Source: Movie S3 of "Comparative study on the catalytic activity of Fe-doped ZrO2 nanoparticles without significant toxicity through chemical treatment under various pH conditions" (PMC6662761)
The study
The authors make Fe-doped ZrO2 nanoparticles (about 20-34 nm) under acidic, neutral or basic conditions, compare their catalytic activities, and test how human skin, lung and kidney cell lines respond to them.

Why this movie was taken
It is part of the live imaging of cells with nanoparticles in the culture medium. The cells are most likely HEK 293T (human embryonic kidney line), named for the companion movies in the same passage. Single-panel, greyscale transmitted-light (bright-field) time-lapse, apparently without fluorescent dye, on a Lionheart live-cell imager. The paper describes nanoparticles in bright field as black specks. The yellow/orange and blue/pale-blue arrows were added by the authors to point out cells; they are not signal. The nanoparticle variant and dose are not stated for this movie (100 µg/mL is used in related experiments). Frame interval, total duration and scale are not given; many frames are repeats, so playback may pause.

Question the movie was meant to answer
What happens over time to the marked cells and to the nanoparticles associated with them?

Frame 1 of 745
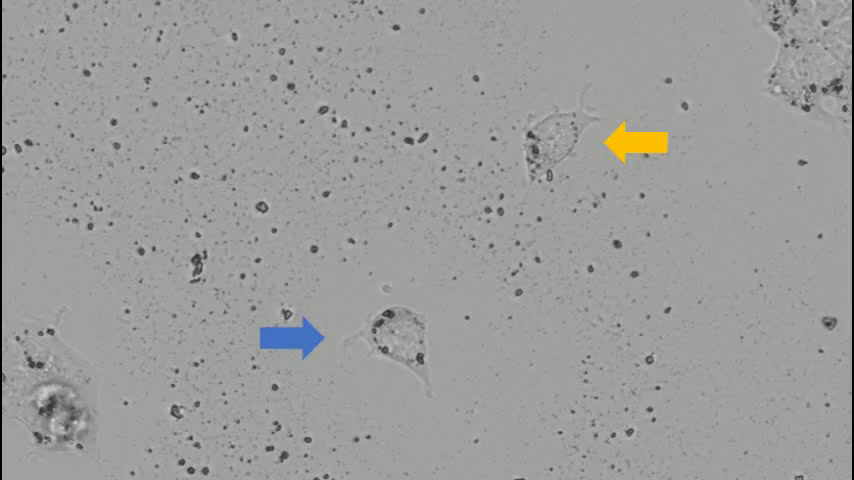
These are adherent human cells, most likely HEK 293T kidney cells, living among Fe-doped ZrO2 nanoparticles that have settled around them. A single 20-34 nm particle is too small to resolve in bright field, so each dark speck is probably an agglomerate, formed as particles clump in salty, protein-rich medium. Cells like these normally grip the substrate through integrin adhesions and crawl by extending actin-driven protrusions. In other cell lines, metal-oxide particles stick to the membrane and are taken up by endocytosis or macropinocytosis, then often gather in lysosomes near the nucleus. The movie asks whether the marked cells keep, gather or shed their particles, and whether they stay healthy.

Both marked cells are attached and look intact, with compact bodies and thin processes anchoring them. Each already carries dark clumps, mostly along one side of the body, though this view cannot separate internalised particles from those stuck on the surface. The unmarked neighbours are loaded too, one with a dense central mass. Much of the substrate is peppered with specks, but some ground beside the cells is nearly bare. Crawling cells may have swept it clean before filming, although uneven settling would look similar, and only movement in later frames can decide.

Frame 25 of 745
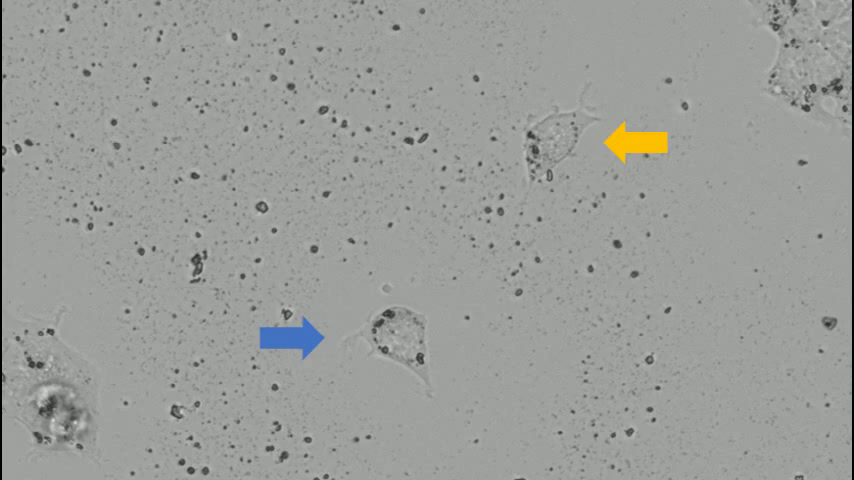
The cells did not visibly change over this interval. Both marked cells keep the same outline, the same anchoring processes and the same dark clumps along one side of the body, and the loaded neighbours are equally still. Even the finest specks on the open substrate and the granules inside the cells hold their places. Living cells normally shuffle vesicles and ruffle their edges within minutes, so stillness this complete probably means that playback is paused on one time point, or that very little real time has passed. It should not be read as cells stalled or paralysed by the nanoparticles.

The interval therefore gives no evidence yet for uptake, shedding or migration, and it leaves open whether crawling cells cleared the bare ground. It does fix the starting state: two attached, intact-looking cells, each already carrying agglomerates against which later movement can be judged.

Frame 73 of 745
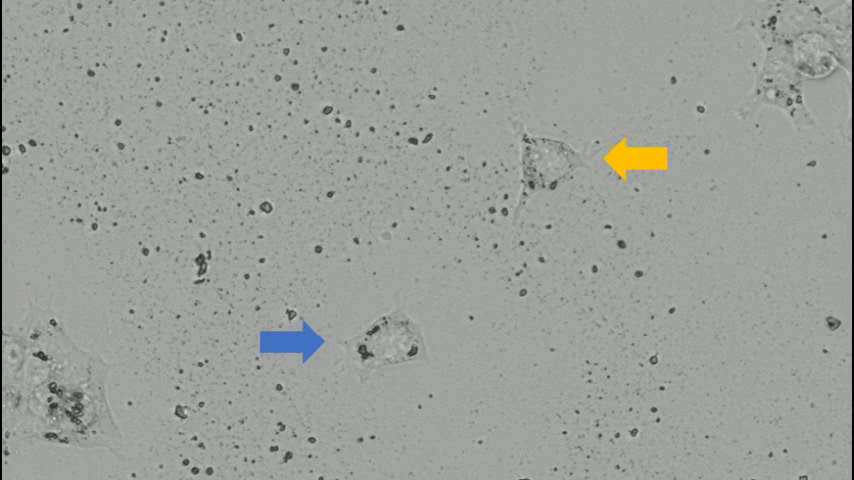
Both marked cells have remodelled their shape and kept their particles, so they are alive and motile; the earlier stillness was a playback pause. Everything changes in one jump, so speed and order cannot be read. The upper marked cell has pulled in its branched upper processes, pushed out new ones and lengthened the one trailing below. The lower marked cell has withdrawn its tail and become broader and more angular. This probably reflects actomyosin retraction and adhesion turnover as each cell tests new footholds.

The clumps shift position within both outlines but stay with the cells, as expected if they are internalised or firmly bound. In the loaded lower neighbour, the dense central mass has resolved into separate clumps as the cell appears flatter, so part of that density was probably cell thickness. In the upper neighbour group one cell has rounded into a refractile ball, with clumps gathered along one side, perhaps entering mitosis. Most substrate agglomerates keep their arrangement, including the one below the upper cell group, which shifts only slightly and no nearer to it. No clear uptake or shedding is visible.

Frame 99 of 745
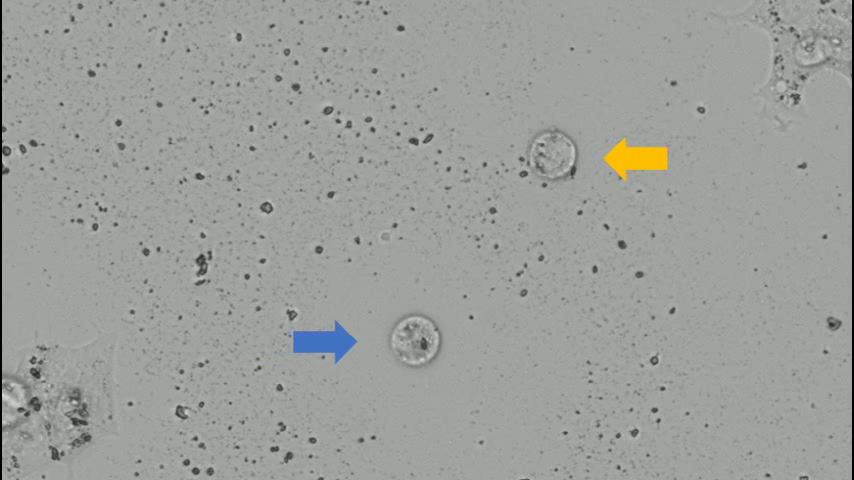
Both marked cells have let go of most of their spread footing and rounded into smooth, refractile spheres, most likely to enter mitosis. In other adherent cells, CDK1 drives focal adhesion disassembly while RhoA-driven cortical actomyosin and osmotic pressure round the cell (PMC7423972), making room for a spindle. The smooth outlines, without obvious blebs or fragments, fit this better than apoptosis, but no metaphase plate is clear and toxic detachment could also round cells. Division into two daughters would settle it. The movie blends one time point into the next, so the speed of rounding and which cell went first are unknown.

The cells carry nanoparticles into this state. The lower cell's peripheral clumps now lie within its disc, consistent with internalisation, though clumps above or below would look the same. The upper cell keeps dark material inside and at its rim. Two clumps that lay beside its long trailing process have probably been pulled along as that process retracted: a pair of matching size now sits just outside the sphere, both shifted by about 0.8 cell diameters in the same direction. Dragging is therefore not the same as uptake.

Some unmarked neighbours are round too. A refractile cell now sits at the edge of the lower group, and in the upper group the earlier ball has given way to a smaller, lobed one, perhaps a dividing cell. The others stay spread, which argues against general detachment.

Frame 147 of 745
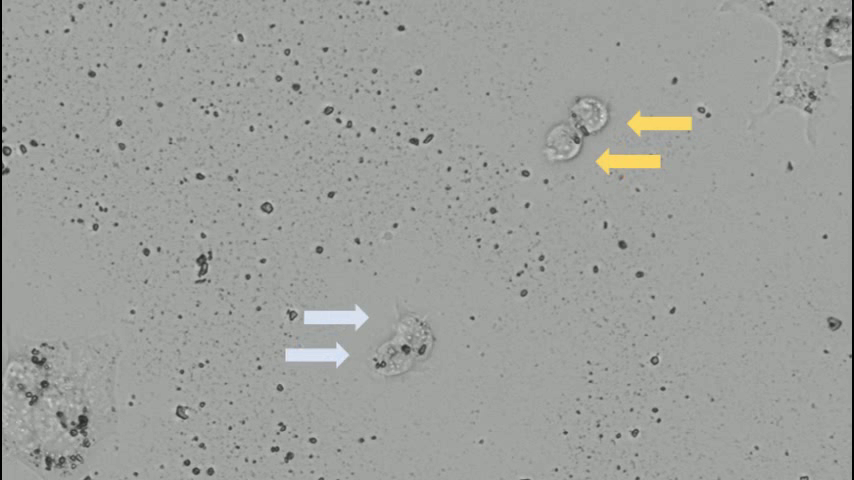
Both marked cells have divided, which settles the earlier question: the rounding was mitotic, not toxic detachment. Each sphere is replaced by two smaller, closely apposed daughters, so these nanoparticle-loaded cells built working spindles and completed at least furrowing. Known cytokinesis uses a RhoA-driven actomyosin ring, then ESCRT-III cuts the midbody bridge. The movie fades straight from sphere to pair, so furrowing is not seen and final separation cannot be judged. The upper daughters remain rounded, while the lower pair is flatter with irregular edges and a fine process, so it is probably re-spreading and further along.

The pairs inherit the dark material. In the lower pair, clumps lie in both daughters and near their contact, consistent with endosomes or lysosomes being partitioned between them. In the upper pair, the most obvious clumps sit at the junction, perhaps vesicles near the old division plane or particles stuck outside. Equal sharing cannot be measured here. The lower neighbour stays spread and loaded, with its clumps rearranged.

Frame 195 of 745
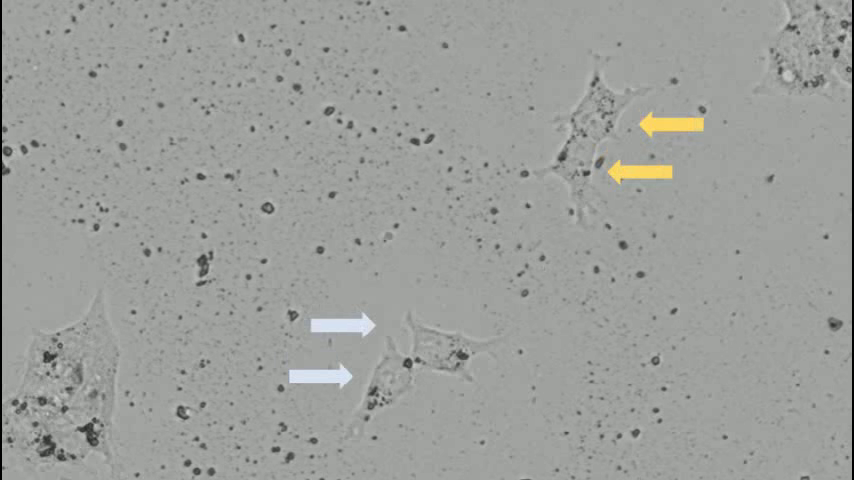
All four daughters have re-entered a spread, interphase-like state, so division has yielded attached, shape-changing cells that still carry nanoparticles. Known mitotic exit lowers CDK1 activity, letting integrin adhesions rebuild and Rac-driven actin flatten the cell. The upper pair, rounded before, is now flat and angular with several pointed processes, but its cells still abut broadly. The lower daughters are pulling apart, each extending processes outward and meeting its sister only at a narrow contact. Opposing traction probably separates them, though this view cannot show whether the midbody bridge is cut. The single fade between time points hides the speed.

Each lower daughter holds clumps toward its far end, which strengthens the case that both inherited particles. Two dark clumps remain at their contact, probably stuck to the surface or lodged at one cell's edge. The upper pair shows many finer dark granules, perhaps simply revealed by flattening. The lower neighbour has extended a pointed protrusion and rearranged its clumps, while most substrate agglomerates stay put.

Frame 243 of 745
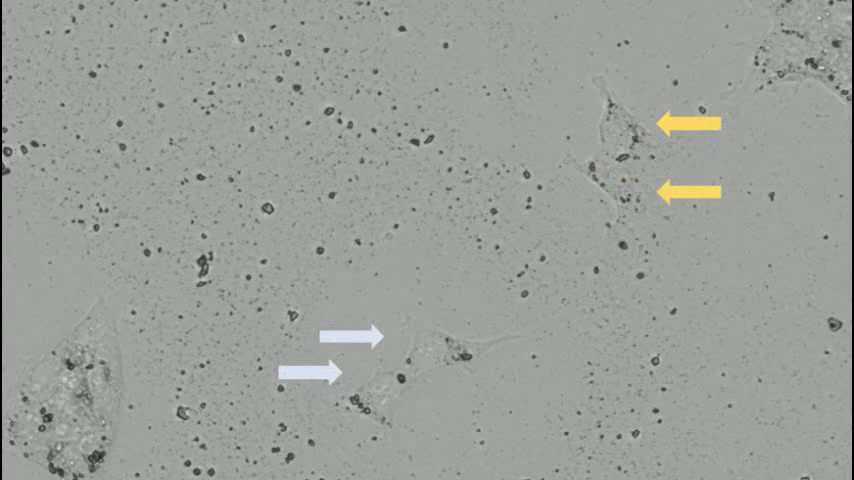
The daughters keep spreading and moving apart while still carrying their nanoparticles, as expected of healthy cells early in interphase. The upper pair has crawled off its earlier footing, away from the densely peppered ground. One daughter tapers into a long process pointing away from its sister, and the other has a thin, low-contrast body whose limits are hard to trace. In the lower pair, one daughter has drawn its outer process into a longer, finer extension, and the other has become broader and fainter. The fading edges probably reflect flattening by Rac-driven lamellipodia, though a small focus shift may add to it.

Clumps travel with the cells. A large one stays near the upper sisters' junction as they move, so it is bound or internalised rather than resting on the dish. The ground they vacated looks fairly bare, modestly supporting the idea that crawling cells gather particles, though uptake itself is not seen. The lower neighbour has a rounder outline and redistributed clumps.

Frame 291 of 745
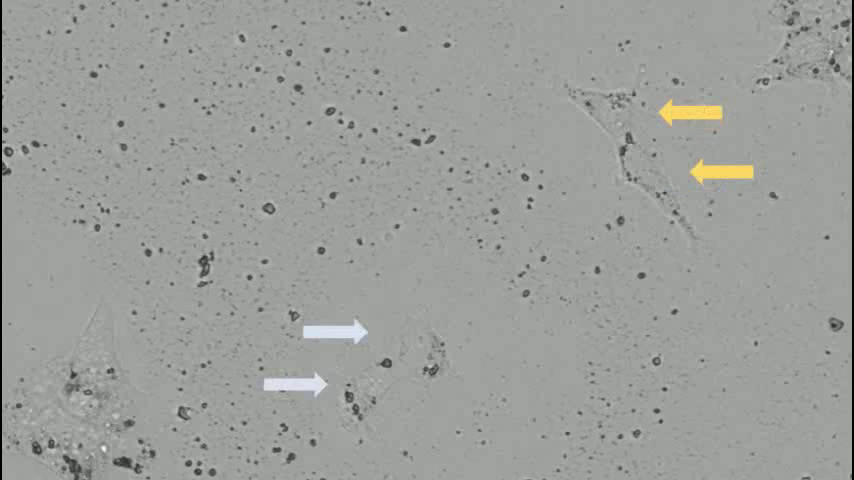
The upper sisters are now strongly polarised and pulling apart. One has become triangular, with a long pointed corner reaching away, and the other is drawn out with a tapering tail, so they meet only at a narrow waist. Opposing actomyosin traction probably stretches them, though remaining adhesion or an uncut midbody bridge could still link them. The lower sisters stay close: one has lost its long outer process, probably by retraction, and both are thin and hard to outline. All the change comes in one step, so its speed is unknown.

Large clumps stay at the upper waist, and the clump between the lower sisters shifts with them, so these agglomerates are attached or internalised. One clump beside the upper pair has moved toward it while nearby clumps stayed put, which suggests tugging by thin membrane rather than drift. The loaded lower neighbour has flattened, and its clumps are more scattered. No shedding or cell death is evident.

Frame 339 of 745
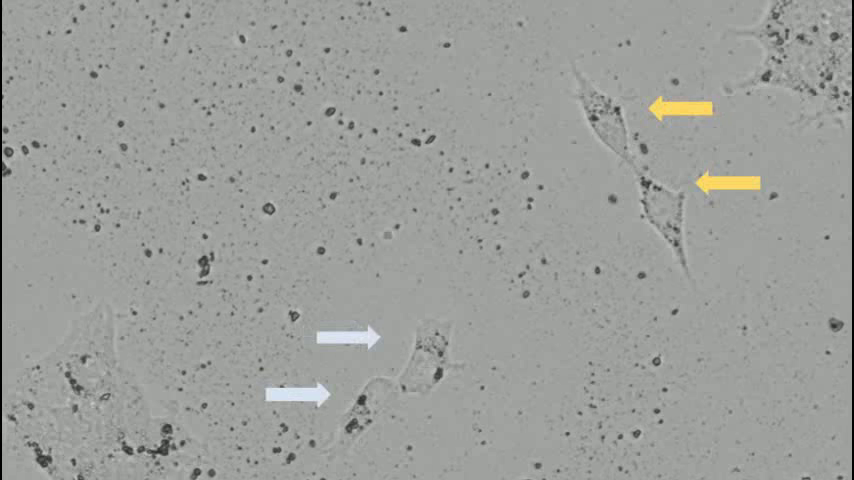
The upper sisters have drawn further apart and now look joined only by a fine strand, one cell spindle-shaped and the other triangular with a tapering tail. They have probably crawled in opposite directions, with actomyosin narrowing the region between them. The strand could be a stretched adhesion, a retraction fibre or a persistent midbody bridge. Darker granules crowd each body, so both remain loaded.

The large clump once at their waist now lies beside the strand, outside either obvious cell body, so it was probably stuck to the surface. This weakens my reading of it as possibly internalised, though very thin membrane may still hold it.

The lower sisters have firmer outlines and touch through a thin, arched process. The large clump at their contact has left that spot, perhaps drawn into the body of one sister, but the jump between time points prevents tracing it. The loaded neighbour above extends finger-like processes, while the lower neighbour's pointed protrusion has broadened. The marked cells show no blebbing or detachment.

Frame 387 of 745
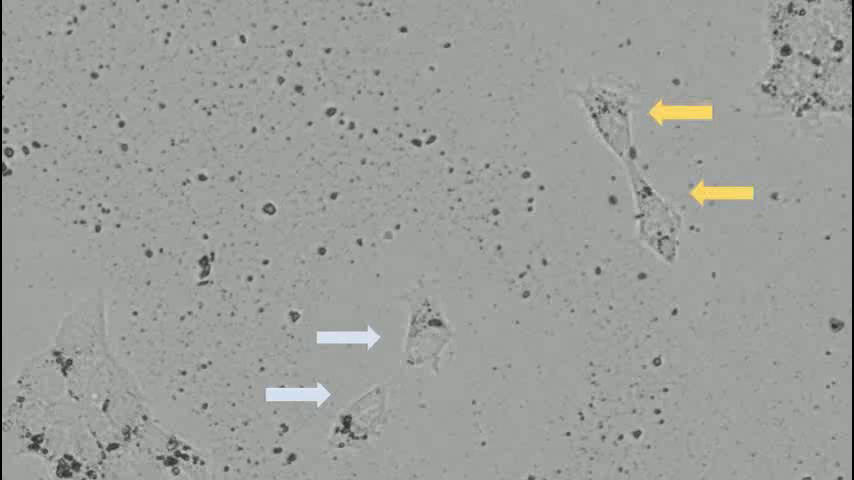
The lower sisters have drawn apart but not clearly separated: the thin arched process has given way to a faint, straight thread, barely resolved, across the open ground between the two bodies. It could be a stretched midbody bridge or a retraction fibre, pulled taut as the cells move away from each other. Clumps stay in both cells. In one sister the most obvious clump now sits toward the opposite end of the body, while the other sister has broadened around a tight cluster. This fits cargo carried inside as the cell repolarises, perhaps on microtubules, though surface particles can also be swept along by actin flow.

The upper sisters remain joined, by a neck that looks thicker than the earlier strand. One has a broader, ruffled front and the other has retracted its long tail, so traction is being rebalanced. The large clump again touches the neck, suggesting that thin membrane still held it. A few specks beside the retracted cell may have been left behind, but shedding is not shown.

The upper neighbour has withdrawn its finger-like processes, and the lower neighbour's clumps have gathered into denser groups.

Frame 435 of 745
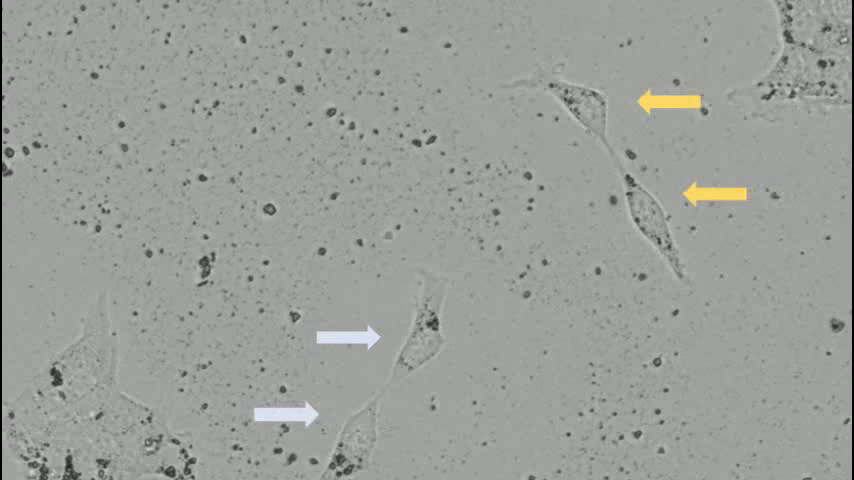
The daughters are still crawling and stretching as elongated, polarised cells, and they keep their loads. The lower sisters remain linked, and the faint thread between them has become a thicker strand where a tapering process from each cell meets the other. Cytoplasm has probably flowed back into the bridge, or the cells have renewed contact along it. The lowermost sister has moved away from its earlier position, and its tight cluster travels with it past substrate specks that stay put, good evidence that this cargo is internalised or firmly bound.

The upper sisters' neck has thinned again. One sends a long process outward while the other regrows a tapering tail, probably under opposing traction. The large clump beside their neck has held its place as the cells shifted, so it may now rest on the dish, which weakens my idea that membrane still holds it. Another clump lies at the neck end of one sister and could be internal.

The upper neighbour extends a new pointed process, and the lower neighbour reshapes its margin and clumps. No marked cell looks blebbed or detached.

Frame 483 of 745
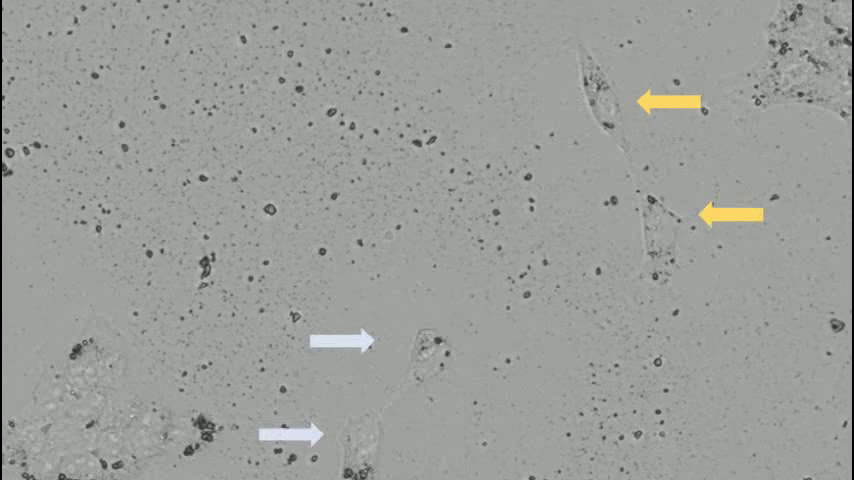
The upper sisters are still repolarising and now appear to be collecting agglomerates. One has pulled in its long outer process and become a spindle pointing away from its sister. The other has replaced its tapering tail with a broad end, probably through local actin protrusion. A faint strand still runs between them.

The large clump beside their neck has gone from its spot, and a similar one now sits at the near end of the spindle-shaped sister. It was therefore probably dragged or picked up, which weakens my last suggestion that it rested on the dish. Another clump has shifted to the broad end of its sister while a nearby substrate clump stayed put. This supports capture by the cell edge, but not internalisation.

The lower sisters also keep a thin link; one has shortened and rounded, with clumps at its margin. The lower neighbour has withdrawn its protrusion, and its clumps now lie mostly in peripheral groups, some possibly outside it. The single fade hides the order of events.

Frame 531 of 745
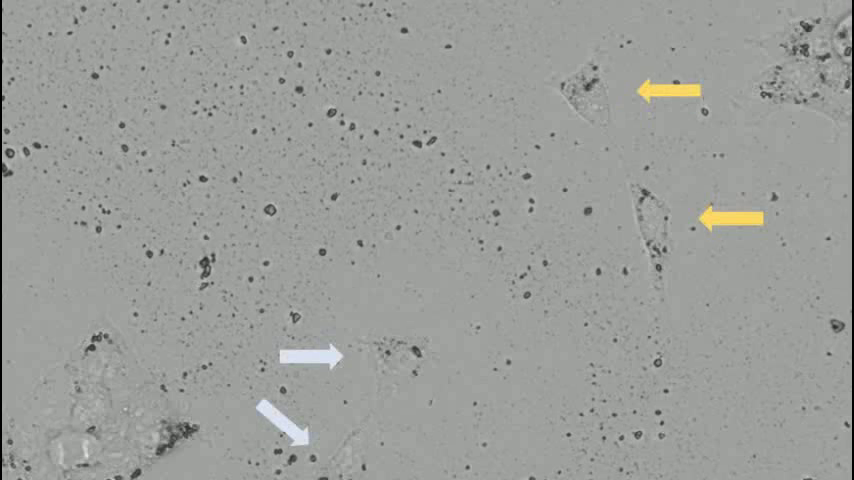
The upper sisters have moved further apart and reshaped again, both still loaded. One has shortened from a spindle into a triangle with its clumps toward the side facing away from its sister. The other has become a spindle with a thin tail. Only a faint, broken line still runs between them, so the link has been stretched thin but has probably not snapped. Small agglomerates beside the spindle-shaped sister have shifted or newly appeared, which may mean dragging or release.

Of the lower sisters, one has flattened into a thin sheet that still carries clumps, while the other has mostly left the field with its cluster. A faint process still seems to join them.

In the loaded lower neighbour group, two parallel bright bars lie within a clear oval cell, about as far apart as half the diameter of the marked cells when they rounded. They are probably chromosome sets separating in anaphase. A smooth, round cell sits in the upper group, perhaps entering mitosis. Without a DNA stain, both readings are tentative, and daughters would confirm them.

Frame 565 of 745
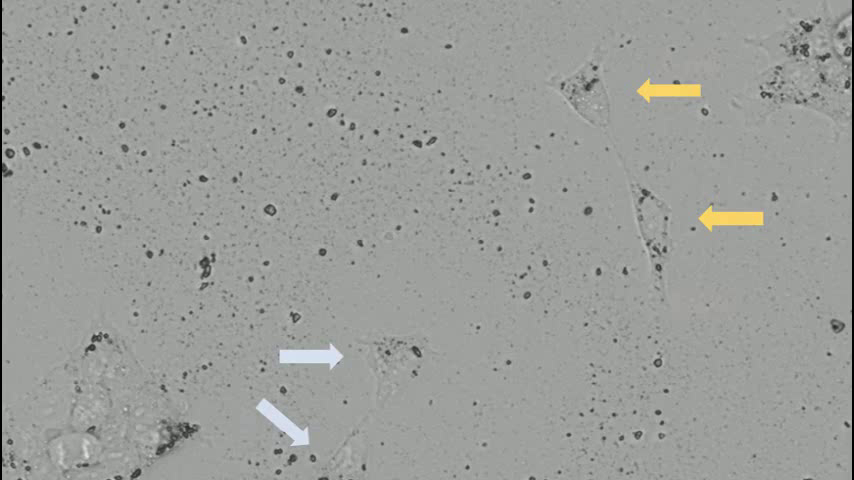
The cells did not measurably move or reshape over this interval. Clumps, processes and substrate specks all hold their places, so playback is probably paused on one time point again.

The picture does sharpen as video compression settles, and it confirms that the upper sisters are still joined. A fine, nearly straight thread runs from the tapered corner of the triangular sister to the near end of the spindle-shaped one. Its straightness suggests tension between cells pulling apart. It could be a persistent midbody bridge, a retraction fibre or a renewed contact, and bright field cannot tell which. The lower sisters' link is also clearer, so both daughter pairs probably remain connected well after re-spreading. Delayed abscission is possible, since high tension in the bridge is one known trigger of the checkpoint that delays it (PMC8699595), but nothing here ties it to the nanoparticles.

The paired bright bars in the lower neighbour group are unchanged, so the anaphase reading remains untested.

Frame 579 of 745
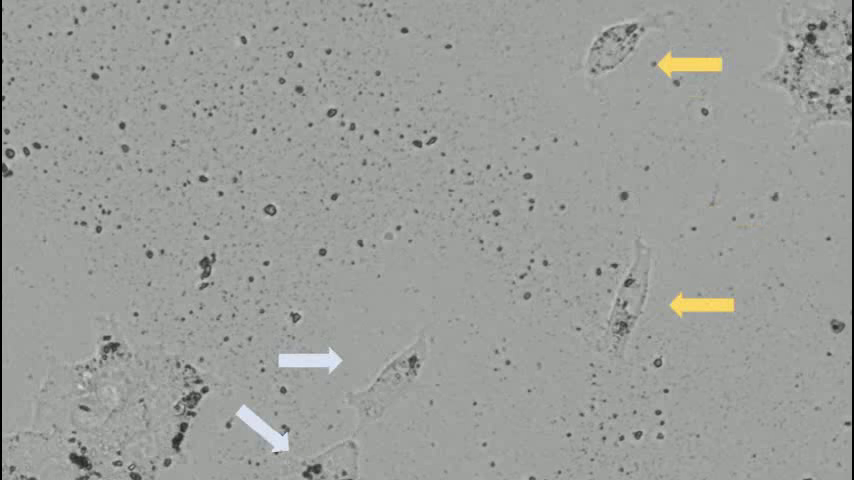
The upper sisters have probably finally separated. They have moved far apart in opposite directions, and the straight thread that joined them is gone, probably snapped, cut or retracted as traction pulled against it, though a thread too fine to resolve cannot be excluded. One sister is now compact and oval, the other a smooth spindle, and both keep dark granules inside their outlines, so the cargo survives long displacement. Near the spindle's former position one clump is gone and a similar one lies a short way off, either dragged there or left behind by the departing cell.

The upper of the lower sisters has contracted from a sheet into a spindle, still joined to its partner by a fine curved process. The partner has re-entered view over the place where free clumps lay. Those clumps are no longer separate, but the dense group in its outline is probably in part the cluster it has carried since earlier time points, so capture cannot be told from a cell simply lying over them.

In the lower neighbour group the paired bars have disappeared, as completed mitosis would predict, but I cannot identify daughters. The round cell in the upper group is also no longer distinct.

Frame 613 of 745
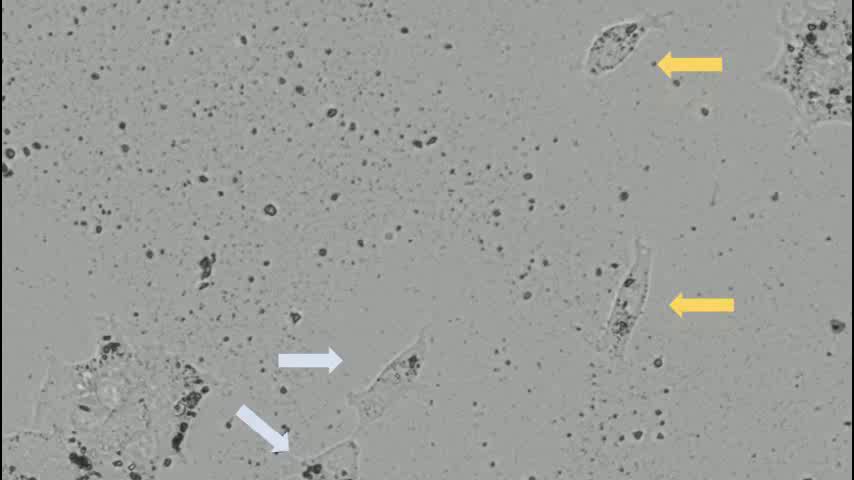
The cells did not visibly change over this interval. Both pairs of daughters, their dark clumps and even the finest specks on the dish hold their places, so playback is probably paused on one time point again and the stillness says nothing about cell health.

The settled picture does help judge separation. The upper sisters show no thread between them even now that comparably faint edges are clear, which strengthens the view that their link has broken. A short, thin filament lies alone on the dish, but it sits well to one side of the thread's former path, by about one and a half rounded-cell diameters, so it is more likely debris than a remnant of the link. The lower sisters still seem to touch through a fine, curved process, so their separation remains unproven.

In the upper spindle-shaped sister, clumps and granules surround a paler, granule-free zone that is probably the nucleus. That arrangement would suit cytoplasmic vesicles holding particles, though bright field cannot exclude particles on the surface.

